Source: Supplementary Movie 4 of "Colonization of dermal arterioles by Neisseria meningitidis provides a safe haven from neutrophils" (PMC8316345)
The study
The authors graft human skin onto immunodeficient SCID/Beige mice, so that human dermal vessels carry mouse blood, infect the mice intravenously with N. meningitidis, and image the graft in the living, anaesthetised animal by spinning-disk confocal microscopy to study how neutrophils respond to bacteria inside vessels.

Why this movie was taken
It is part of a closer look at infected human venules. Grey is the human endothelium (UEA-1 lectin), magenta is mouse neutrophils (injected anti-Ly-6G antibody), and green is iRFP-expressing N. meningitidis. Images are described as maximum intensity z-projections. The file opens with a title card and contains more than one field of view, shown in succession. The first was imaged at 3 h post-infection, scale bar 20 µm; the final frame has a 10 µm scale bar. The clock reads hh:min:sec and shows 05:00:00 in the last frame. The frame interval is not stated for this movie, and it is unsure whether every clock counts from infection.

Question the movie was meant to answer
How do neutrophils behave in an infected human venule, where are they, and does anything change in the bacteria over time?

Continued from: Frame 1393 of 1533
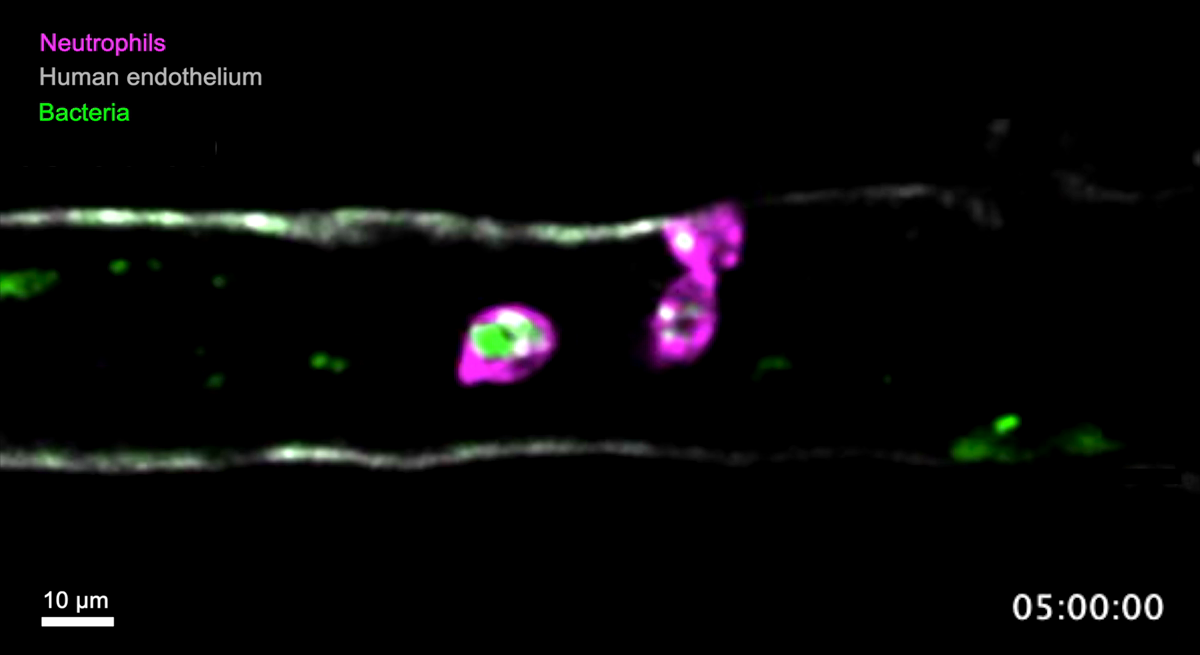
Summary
In these human venules carrying mouse blood, meningococci colonise the endothelium and mouse neutrophils adhere, crawl and take up bacteria from it. Recruitment had already happened when imaging began. At 3 h after infection, bacteria lined the branched vessel and about ten neutrophils lay in or beside it. Over 20 min, shown first in projection and then again as a 3D rendering, neutrophils moved at roughly 3–11 µm/min between wall-bound patches and carried bacterial masses with them, as phagocytosis predicts. One reached a small patch in the left branch and merged it with its cargo. One stayed empty despite passing near bacteria before gaining signal, and the large junction aggregate was only partly covered.

In a second venule, from 4 h to 05:00:00, a heavily loaded neutrophil moved little while its cargo repeatedly rounded up and lobed. Its partner touched the central patch at 04:32, returned from 04:41, crawled over it on a thinning strand that broke by about 04:55, and joined a third neutrophil on the upper wall. Many wall-bound bacteria persisted, so local removal was incomplete. Abrupt losses and returns, such as at 04:17:30 and 04:23, were probably jumps in sampled depth.

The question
The movie answers this partly. Neutrophil behaviour is clear: they crawl on human endothelium, pause at adherent meningococci and travel with bacterial cargo (frames 373, 605–793). They are mostly inside the venule, against the wall or apparently in the lumen, where attachment outside the imaged plane is likely (985–1393); one may have left the vessel (373). In the same study's TNF-inflamed grafts without bacteria, mouse neutrophils also populate human vessels and change position, so crawling alone does not show attraction to meningococci; infection raises endothelial E-selectin in other work (PMC12711198). Phagocytosis is well supported by cargo moving with cells, by bacteria inside Ly-6G rims and by a patch site found bare after a neutrophil crossed it (1305–1393), but individual captures are less certain because cells cover patches and depth varies.

Bacteria are redistributed into neutrophils, and some patches shrink. Growth, killing and net clearance are not shown.

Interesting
1. The partner and the heavily loaded neutrophil stayed linked by a Ly-6G-positive strand that stretched to about 12 µm before breaking (1305–1393). The strand is clear; that it is a membrane tether, rather than a retraction fibre or DNA trap, is moderately likely. In other work, migrating neutrophils stretch their rear on endothelium and shed trails (PMC7806483). Membrane and DNA dyes, with electron microscopy, could distinguish these.

2. The main cargo did not shrink or visibly dim for an hour while changing shape (913–1393). About half of it is at the top of the display range, so moderate dimming would be hidden; killing may also be slow, or iRFP may outlast bacterial death. Raw intensities, a viability or pH reporter, or plating bacteria from sorted neutrophils, would test survival.

3. The pale part of that cargo, where another label coincides with iRFP, grows from about a third to over half (913–1393). Ly-6G signal at the cell rims also rises by roughly half, so overlap may explain much of this; internalised Ly-6G antibody or endothelial glycans are less certain. Separate channels, single optical sections, and controls omitting lectin or antibody would decide.

